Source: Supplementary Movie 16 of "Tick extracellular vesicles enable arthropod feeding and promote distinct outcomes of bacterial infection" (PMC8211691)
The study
The authors purify extracellular vesicles from tick cell lines, salivary glands and saliva, and test what they do in tick feeding and in bacterial infection of mice. They also ask whether microbes living in or with tick cells affect the vesicles.

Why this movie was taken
It is a nanoparticle tracking recording (NanoSight) of vesicles from the Dermacentor andersoni cell line DAE100 infected with the intracellular bacterium Francisella tularensis (live vaccine strain, 10 bacteria per cell, 18 h at 34 °C in vesicle-depleted medium). A companion movie shows vesicles from uninfected DAE100 cells. Medium was cleared by spins, passed through a 0.22 µm filter and ultracentrifuged; vesicles were resuspended in PBS. No cells are filmed. Single greyscale view: in this method, spots are laser light scattered by particles moving in liquid; there is no fluorescent marker. Spot size on screen is not true particle size. 240 frames, 640 by 480 pixels; frame interval and scale are not given.

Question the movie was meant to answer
What are the number and size distribution of particles released by infected tick cells, for comparison with uninfected cells?

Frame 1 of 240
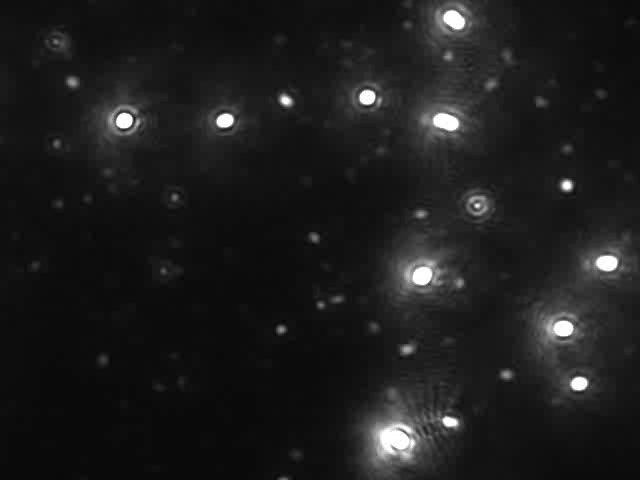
These particles are the secreted output of infected tick cells, now suspended in PBS with no cell present. Animal cells generally release vesicles in two ways: multivesicular bodies fuse with the plasma membrane and free small exosomes, or the plasma membrane itself buds. Both kinds carry protein and RNA to other cells, and in tick saliva they could reach host skin. Francisella is known to escape the phagosome and multiply in the cytosol of host cells, so infection might alter vesicle traffic, membrane stress or cell death, and with them how many vesicles leave and of what size. The recording probes this through Brownian motion, since smaller particles diffuse faster and each track yields a hydrodynamic diameter.

At the start the population is dispersed but strongly uneven: roughly a dozen particles scatter intensely among several dozen faint ones. Because scattering climbs steeply with size, the faint majority is probably small vesicles and the bright minority larger vesicles or clumps formed during pelleting; ringed particles lie out of focus, so brightness alone cannot size them. Scatter also cannot separate tick vesicles from protein aggregates, bacterial outer-membrane vesicles or the odd small bacterium that passed the filter. One frame shows no motion, and an infection effect needs the uninfected sample.

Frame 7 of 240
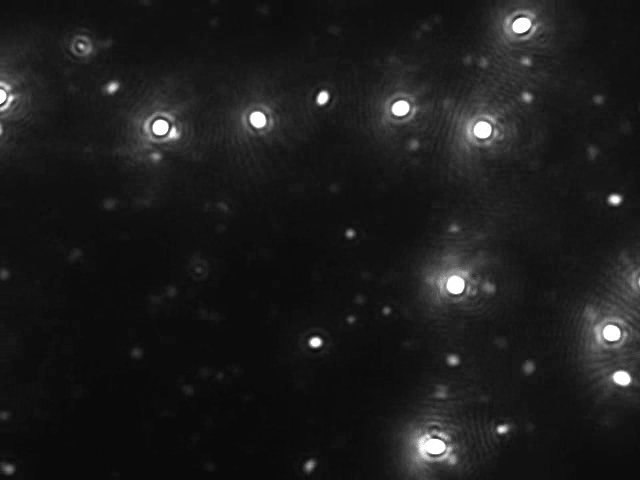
The vesicles are being carried by the surrounding PBS while they diffuse. Nearly all advance the same way, most by similar amounts, because passive particles this small follow the liquid. One bright particle travels almost twice as far as most, in even steps. Steady, directed travel suggests faster liquid, perhaps at another depth, rather than diffusion; swimming Francisella is unlikely because the species is known to be non-motile.

Brownian motion is what remains: neighbours deviate sideways by different amounts, some reversing between steps, as solvent molecules strike them unevenly. Only this scatter reports vesicle size, so the drift must be subtracted or diameters would come out too small.

Particles also move in depth: one ringed particle fades away within a few frames, while a formerly faint one becomes bright. This supports the earlier caution about brightness. One bright particle enters upstream as another leaves downstream, so the sample is being refreshed, and nothing here shows vesicles forming, merging or bursting.

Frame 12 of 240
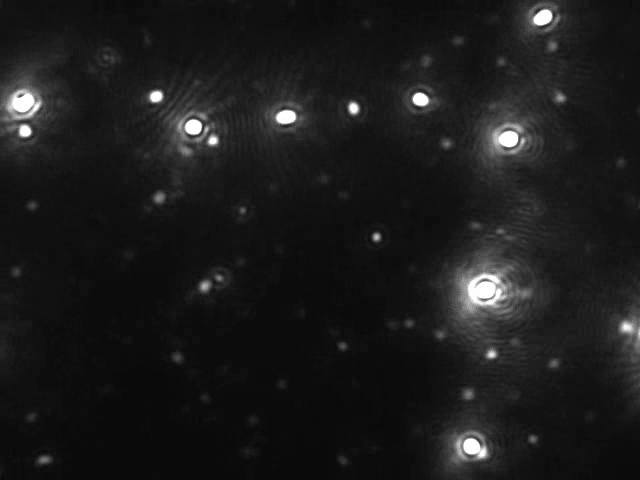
Carried by the same drift, one of the strongest scatterers below centre loses nearly all its halo by frame 10, then flares brighter than before at frame 12. Nearby particles do not pulse with it, so the laser did not simply flicker. An irregular particle tumbling in the beam would do this: probably a vesicle clump, possibly a bacterium that passed the filter. Movement in depth or through uneven light could also explain it. Membrane rupture does not fit a signal that returns in full.

Another bright particle near centre fades steadily to a faint spot, as expected for one leaving the illuminated layer while remaining intact.

Close neighbours behave independently: a bright particle and its small companion more than double their gap by frame 11, then close part of it. That argues against a rigid doublet or budding, and is what diffusion predicts. Net advance over these five steps varies among the bright particles, but by no more than random steps of the size seen here would produce. The particle that ran ahead up to frame 7 now falls behind its neighbours, so a lasting faster layer is not supported. Two bright particles have left or are leaving downstream, so any single-frame count is only a sample.

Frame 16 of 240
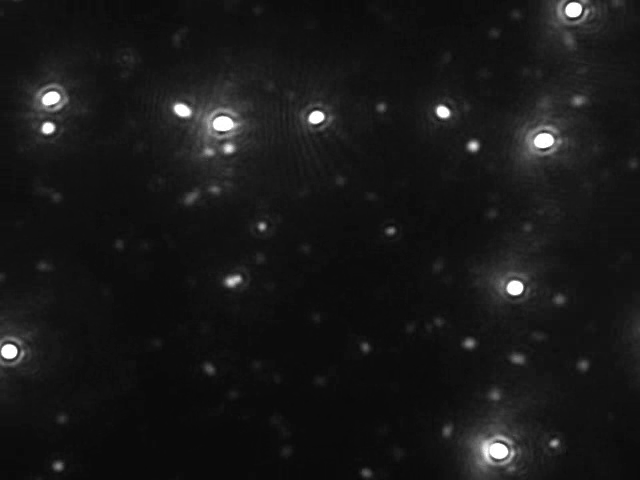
The strongest scatterer below centre is probably an anisotropic body reorienting in the liquid, because its flashing now repeats. It collapses to a compact spot at frame 13, flares at 14 and 15, then dims again at 16, while drifting at about its neighbours' pace. They do not share the rhythm, and passage in and out of the light layer would hardly reverse so abruptly, so the depth or uneven-light explanation offered earlier is weakened. Rotational diffusion slows with the cube of size, so fast tumbling would bound its length, but the frame interval is unknown. A vesicle clump or a small Francisella coccobacillus both remain possible.

Left of centre, two fainter particles overlap into one spot at frame 14, separate at 15 and overlap again at 16. They are probably crossing in projection at different depths, so this is not evidence of vesicle fusion. Such overlaps can lower the count and confuse tracks. A fresh bright particle meanwhile enters upstream.

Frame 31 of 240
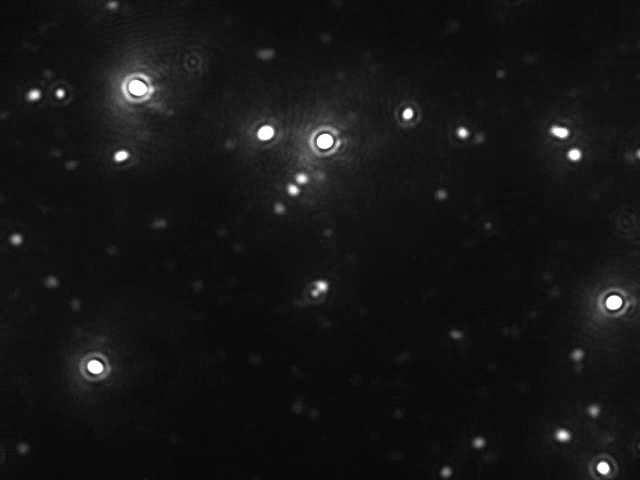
The particles from infected cells are still diffusing as independent bodies while the liquid carries them. Over these 15 frames the bright ones share one drift, but the neighbouring pair above centre spreads apart by almost half by frame 26, then closes slightly. That unevenness is the signal tracking uses for size.

The close pair of faint particles has neither merged nor parted for good: its gap roughly doubles by frames 23 to 26, then shrinks again. One member keeps a defocus ring, so different depths still fit. Their long company makes a brief crossing less certain, and a loose tether remains possible; fusion or a rigid doublet does not fit.

The flashing scatterer flares hugely at frames 18 and 19, is compact by 23, dim at 29 and brighter again at 31, out of step with its neighbours, which again suggests tumbling. Its random wander about the drift since frame 1 is only about a third of a typical particle's, so it is probably large as well as bright: a vesicle clump, or possibly a bacterium. A bright upstream particle also dims to frame 26 and flares by 31, so flashing is not unique to it. A few such large bodies would skew the upper tail of the size distribution.

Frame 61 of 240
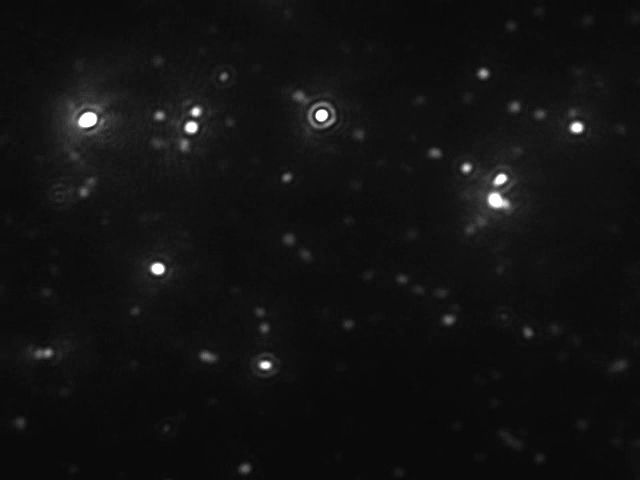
The vesicle suspension keeps diffusing and being replaced by flow; the number the tick cells released was fixed before filming. Two persistent strong scatterers each advance over a quarter of the field, while several bright ones leave downstream and others enter.

Brightness turns over faster than position. Two left-of-centre particles, bright at frame 51, are faint by 56, while a faint blur nearby becomes bright by 61. Intact particles changing depth or orientation probably explain this; rupture would not produce the reverse change.

The faint trio trails its bright companion all interval, and that gap roughly halves. Slightly different flow speeds plus diffusion fit, though a loose aggregate remains possible. A body entering at lower left is one bright ringed spot at frame 59, then dims to two adjacent spots at 61. They lie along its direction of travel, so one body caught at two places during an exposure fits as well as a doublet; a dividing vesicle is unlikely.

Spots in general stretch along their own path, more so when they move farther in a frame; at frame 41 several bright ones share the same slant. A drawn-out shape is therefore weak evidence for an elongated vesicle or clump.

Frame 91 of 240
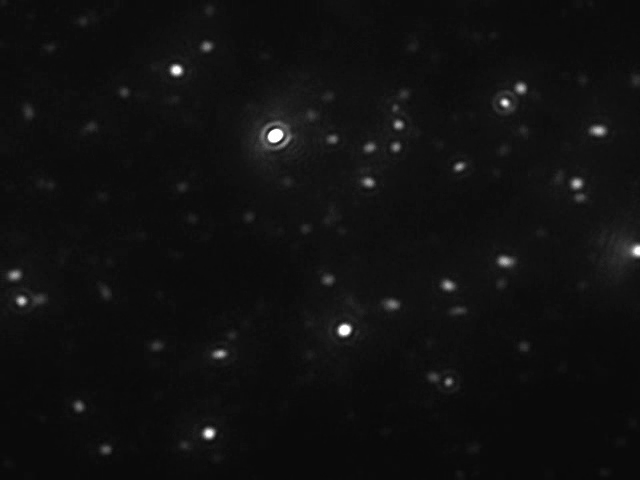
The infected-cell particles go on drifting and diffusing singly, and the clearest candidate for a small cluster does not hold up well. The lower-left body crosses over a quarter of the field, switching between one bright ringed spot (62, 67, 69, 72 to 75) and two dim ones (61, 71, 79, 85, 87). A freely tumbling doublet should show its two parts at many angles, but here they lie along the direction of travel each time, within about ten degrees. One body caught at two places within an exposure explains this better, though a doublet is not excluded. Its fast changes in brightness still suggest an irregular particle, and its random wander is about half a typical particle's, so it may be fairly large.

Other pairs behave as separate bodies: the ringed scatterer above centre dims abruptly by 66, and its companion overlaps it at 71, then emerges on the other side. That is passing, not fusion.

Among the upper-left particles, one rises from faint to intense by 76 while two neighbours fade, again favouring depth or orientation over vesicle growth or loss. Fewer very strong scatterers remain at 91, partly because some left downstream; this is sampling variation, not changed secretion.

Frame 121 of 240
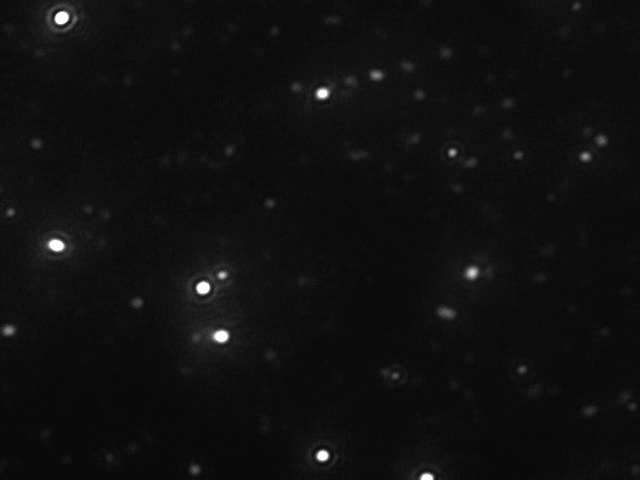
The infected-cell particles continue to diffuse in flow, and the strongest scatterer left at frame 91 now shows why brightness is a poor guide to size. It stays intense to 106, is small and faint at 111, flares at 116 and is faint again at 121, while advancing steadily. An irregular body tumbling probably explains this; depth changes could contribute, but rupture would not reverse.

A second bright particle, upper left of centre, becomes a three-lobed group at 111, then a compact bright spot with faint neighbours spreading away by 121. A loose vesicle clump coming apart would fit, but so would separate particles crossing in projection.

Near the left, two particles meet at 96 and swing around each other. One becomes intense and the other dims; their gap opens to frame 113, closes until they touch at 118, and opens again by 121. Independent diffusion allows such wandering, but staying close for 25 frames leaves a loose tether possible. A third body beside them brightens and roughly doubles its distance, as an independent neighbour would. Fresh bright bodies enter upstream, supporting the view that their earlier scarcity was sampling.

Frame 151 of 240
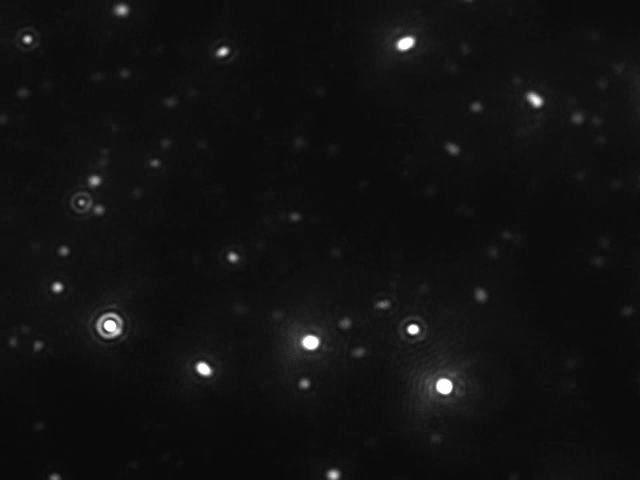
The particles from infected cells are still diffusing separately in a steady flow, and the leading bright bodies cross a quarter to a third of the field. The dominant scatterer below centre stays intense to frame 141, collapses to a small spot at 146 and partly recovers by 151. The body below it emerges from near invisibility, flares at 141 and stays intense. Such opposite changes fit independent tumbling or depth movement, not transfer of material between vesicles.

Behind them, two faint particles nearly touch at 136, then separate about fourfold while one becomes intense, arguing against fusion. The bright survivor of the three-lobed group dims at 131 and brightens again as its faint neighbours scatter, so crossing particles still explain it as well as clump breakup.

Halos, and interference fringes at 141, spread around the largest bodies. They could hide small vesicles nearby, so samples rich in large aggregates might be undercounted at the small end. There is no sign of a changing population; new bright bodies replace those leaving.

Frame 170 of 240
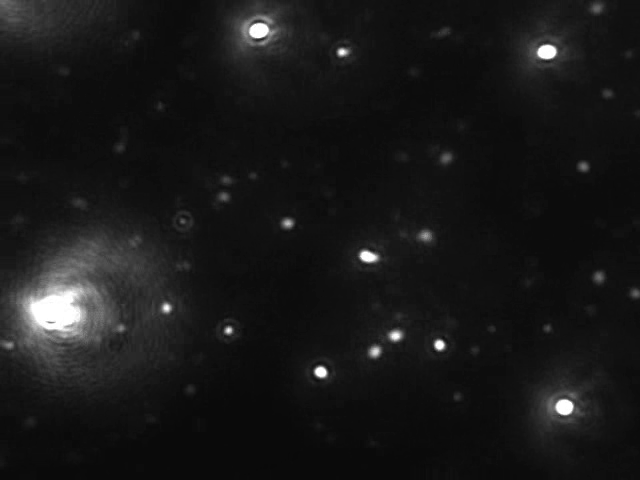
The infected-cell sample contains at least one very strong scatterer, probably a large aggregate rather than a single vesicle. Its glow precedes it across the upstream edge by frame 157; the body enters by 161 and becomes a broad, irregular, saturated patch by 170. Its light at 170 exceeds the early flasher's biggest flare, near frame 15, by only about a fifth, but it throws a much wider halo than its present neighbours. It advances about as fast as nearby particles, so drift is enough to carry it. Anything much larger than the 0.22 µm filter probably formed afterward, as pelleting pressed vesicles and protein together; a bacterium, debris or a contaminant cannot be excluded. Its glare makes faint vesicles beside it hard to detect, strengthening the undercounting concern, and a second glow at the upper-left edge suggests another such body nearby.

Elsewhere, the dominant scatterer flares at 161, then shrinks to a compact spot by 170, while another near the top intensifies. A ringed particle and its companion overlap at 154 to 157, then separate, so they passed without fusing. One rare giant says nothing about an infection effect.

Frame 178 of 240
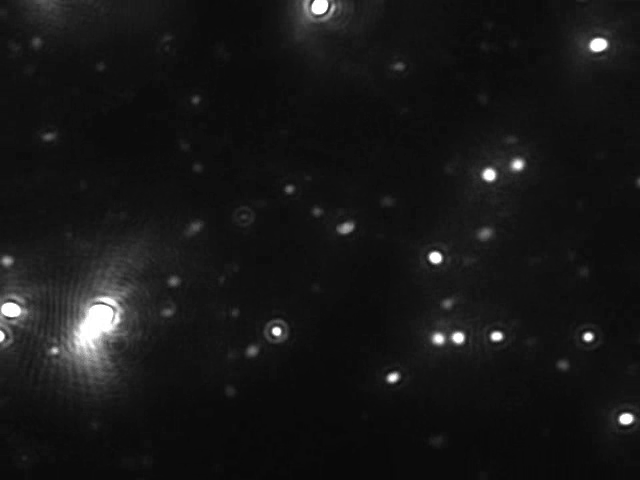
The giant scatterer is probably one irregular aggregate turning in the liquid. Its broad glare contracts to a compact core by frames 173 and 174, spreads again at 175, and becomes a lobe pointing down-left by 177 and 178, while the body advances with the drift. No fragment visibly leaves it. Its reach is therefore intermittent: when the glare shrinks, faint particles beside it can be seen, so undercounting near it varies from frame to frame. Two more strong scatterers enter behind it, and interference fringes extend between them.

At upper right, a faint particle appears beside a brighter one by 174, then rises to intense by 178 as its neighbour brightens too. Gain in both does not suggest budding; movement into better light or focus is likelier. The close pair at lower centre swings level without merging, too briefly to show a tether.

The second giant suggested at upper left remains unproven. Its glow is weaker than at 170 but still spreads in from the edge, and no body has entered.

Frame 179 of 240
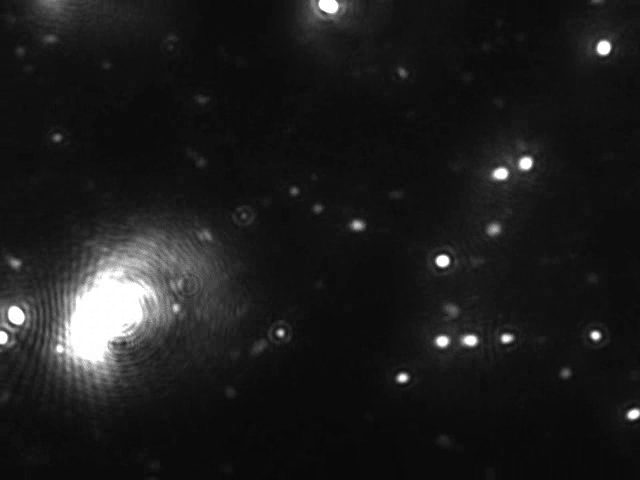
The giant aggregate has probably turned again and is now throwing far more light toward the camera. Its saturated patch grows nearly fivefold in one frame while the body advances little more than its neighbours. Real swelling or sudden clumping on that scale is unlikely in one step, especially as its glare has already contracted and spread before. The bright bodies behind it do not flare with it, so the laser did not simply brighten. Faint particles at its edge respond differently: one on the downstream side remains a compact spot, one beside the lower lobe stays visible, and one just above can no longer be made out. The fine ring now seen there is probably a mark on the optics lit by the glare rather than that particle. The glare therefore hides some vesicles but not all.

Diffusion shows in the lower-centre pair, whose gap widens by about a third in this single step, which weakens any idea of a rigid link.

At the upper-left edge the glow is slightly stronger, so another large scatterer may lie just outside the view.

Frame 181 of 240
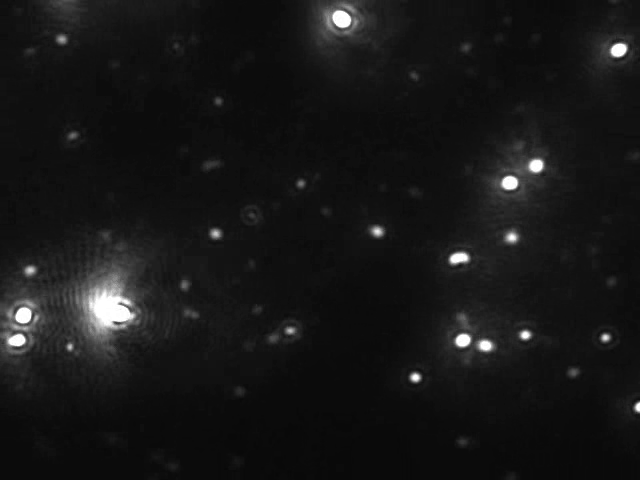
The giant aggregate has probably turned its strongest scatter away from the camera. Its glare keeps a broad lobe at frame 180, then collapses at 181 to a compact core with a weak fan behind it. No fragments spread from it and it stays in the light, so reorientation fits better than breakup. The bright bodies behind it stay intense, so the laser did not simply dim.

The small particle beside its lower lobe survives the whole flare as a separate spot, and another just ahead and above becomes clearer as the glare retreats. The flare had masked such vesicles without altering them.

Brownian motion continues: the upper-right pair separates slightly as its lower member sinks more. The lower-centre pair swings and loses about a fifth of its gap, reversing most of the previous widening. A rigid link still looks unlikely, but free diffusion and a loose tether both remain possible. A bright particle above that pair becomes two-lobed at 181, perhaps a doublet or a jump during exposure; one frame cannot show division.

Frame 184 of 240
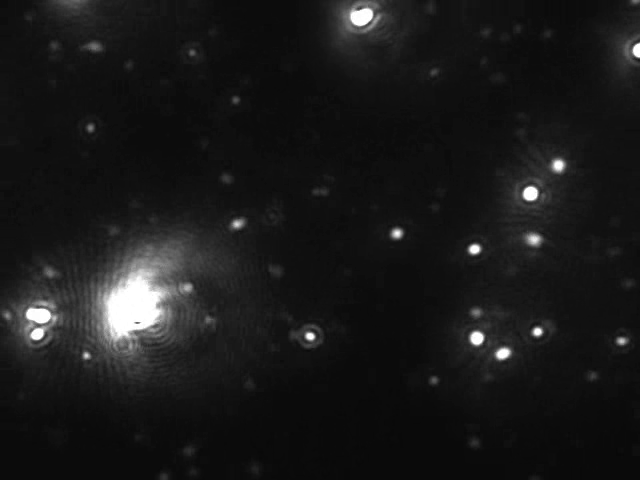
The giant aggregate probably rotates back into a strongly scattering orientation. Its compact core expands into a saturated patch at frame 182, then stays broad through 184 with changing edges and a fan of light trailing upward. Real regrowth is unlikely after collapse and recovery within so few frames, and no piece visibly leaves. The small particles ahead and below remain detectable, so masking is again partial. One tiny ringed spot at the lower edge of the glare barely moves while everything else drifts, so it is probably on the optics and should not count as a vesicle.

Diffusion keeps shifting neighbours: the lower-centre pair closes until 183, then its gap widens by well over half in one step, further weakening a rigid link.

The two-lobed particle above that pair is compact from 182 onward, while two other bright bodies look two-lobed at 184. Such brief lobes probably reflect jumps during exposure or overlap, so they are weak evidence for doublets.

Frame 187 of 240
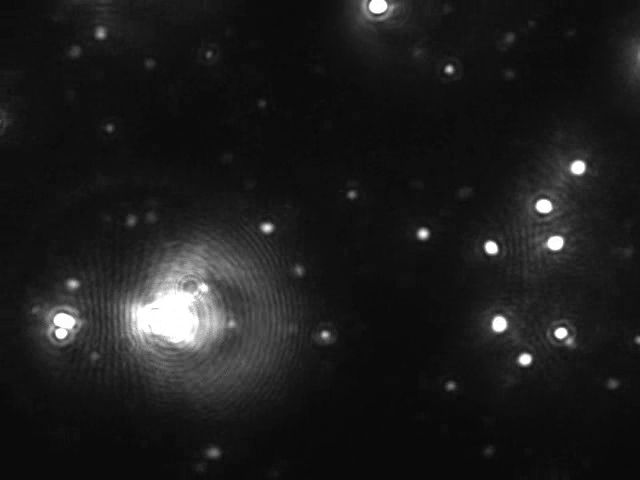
The giant aggregate keeps turning as it drifts: its glare tightens through frames 185 and 186, then broadens at 187 into an uneven core with a wide fringed halo reaching downstream. No piece separates, and the small particles just ahead remain visible, so reorientation still fits better than breakup.

Vesicle diffusion is clear in the lower-centre pair, whose gap widens by about 40% over three steps, making a short tether unlikely. The upper-right pair also spreads by nearly a third. The particle above the lower-centre pair looks two-lobed at 185 and single at 186, with lobes no farther apart than its drift, so a jump during exposure explains it better than a doublet.

Behind the giant, a bright body and its small companion travel together while their gap closes by about a third. Loose clumping or chance approach could explain this, but they have not merged. A faint particle below the giant advances only about a third as far as most, and dims, probably from diffusion or slower liquid at another depth.

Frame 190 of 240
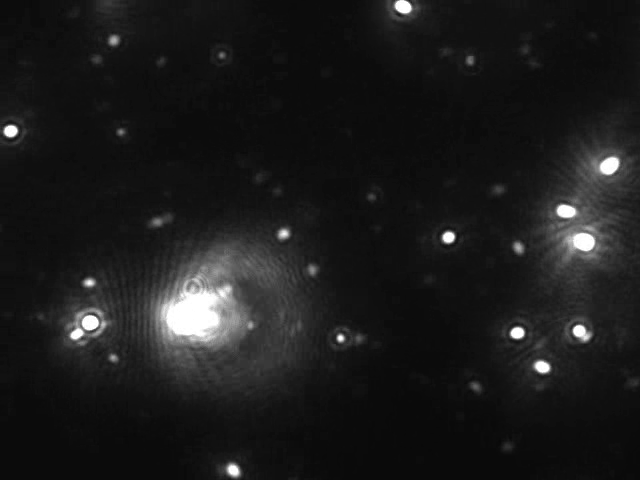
The giant aggregate keeps turning through strongly and weakly scattering orientations. It collapses to a compact core at frame 188, throws a tall lobe upward at 189, then lies as a horizontal patch with a downstream halo at 190, still moving at about its neighbours' pace and shedding no visible pieces. A small ringed spot at the top of the glare, farther downstream than the one noted at 184, stays in place and all but vanishes when the glare shrinks. It is probably a second mark on the optics, not a vesicle.

Behind the giant, the small companion swings from beneath the bright body to its trailing side. Their gap widens by over half by 189 and then shrinks by about a quarter. That reverses the earlier closing, so free diffusion gains over a clump, though a loose tether remains possible.

Ahead of the giant, a faint particle that had trailed a ringed one emerges on its leading side at 189 and moves farther off by 190. The two passed at different depths rather than one budding. A compact bright particle entering upstream again shows replenishment.

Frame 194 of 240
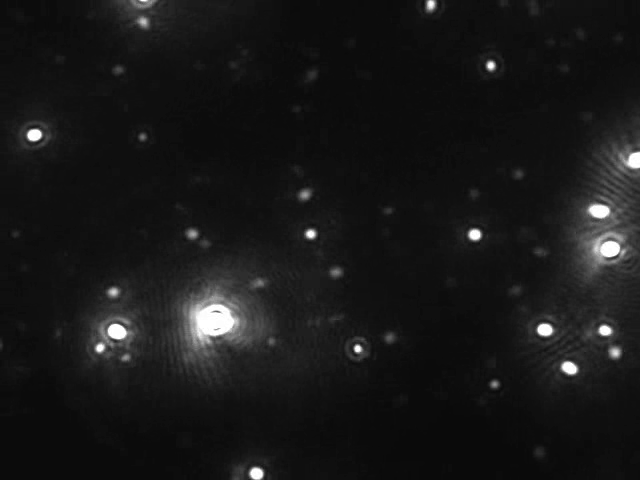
The giant aggregate again turns toward a weakly scattering orientation as it drifts. Its patch becomes upright and lobed at frame 191, broadens at 192, then tightens to a ringed core by 194 without visibly shedding fragments. The ringed mark once beside it is no longer visible as the glare moves on, as expected for dirt on the optics.

Diffusion separates several close particles. The faint body ahead of the giant moves over half as far again from its ringed neighbour, and at far right a faint body overlapping a bright one clears it, so neither looks like a bound doublet. Behind the giant, the small companion's gap widens by about 30%, further weakening a tether. A faint pair above the giant stays close while its axis swings, so a small clump remains possible there.

A bright ringed body now appears at the upper-left edge, where the glow had lingered. This supports the earlier idea of a strong scatterer just outside, though its full size is not yet visible.

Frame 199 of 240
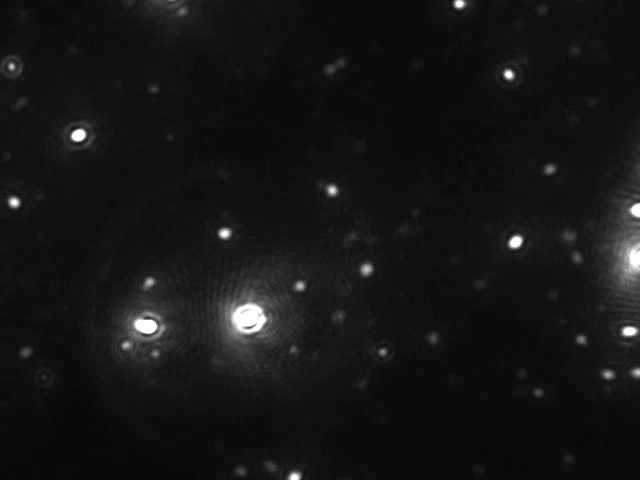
The giant aggregate completes another turn while drifting like its neighbours. Its glare narrows to a small core with a fan reaching up and downstream at frames 195 and 196, bursts toward the opposite side at 197, and contracts to a ringed core by 199. The reversed fan and absence of visible fragments again favour reorientation.

Behind it, the bright body and two small companions keep almost the same arrangement, although the nearer gap narrows slightly at 197 and is about a fifth wider by 199. This briefly makes a loose clump more plausible, but the earlier large gap changes still oppose a rigid one. The nearer companion brightens from 195, then dims sharply at 199, so its visibility changes without merging.

The faint pair above the giant becomes one compact, brighter spot by 199; overlap or fading of one member explains this as well as clumping.

The upper-left scatterer travels with the flow but stays cut off by the edge, so its size remains unknown.

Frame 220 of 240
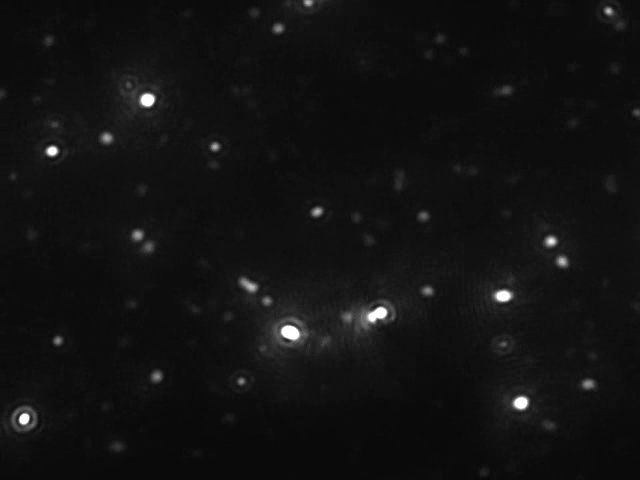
The giant aggregate enters a quiet stretch. Its glare is still broad at frame 200, collapses at 201 and stays modest to 220, with a weak fan at 206 and 209, as if it had turned to a weakly scattering side or moved in depth. Its core is drawn out along changing axes that the body behind does not share, so it is probably a compound body of vesicles or protein held together. At 218 and 220 the core shows two lobes, but it is single at 219, so an overlapping particle or a jump during exposure fits better than breakup. Tracking would count it as one large particle.

The nearer small companion brightens at 203, fades by 217 and about doubles its distance from the bright body. That undercuts the loose clump I considered at 199; independent diffusion fits better.

Farther back, two faint particles close together at 213 touch by 217 and keep two lobes at 220, so they show no fusion.

The upper-edge scatterer brightens to 217, then dims, still cut off, without approaching the giant's glare.

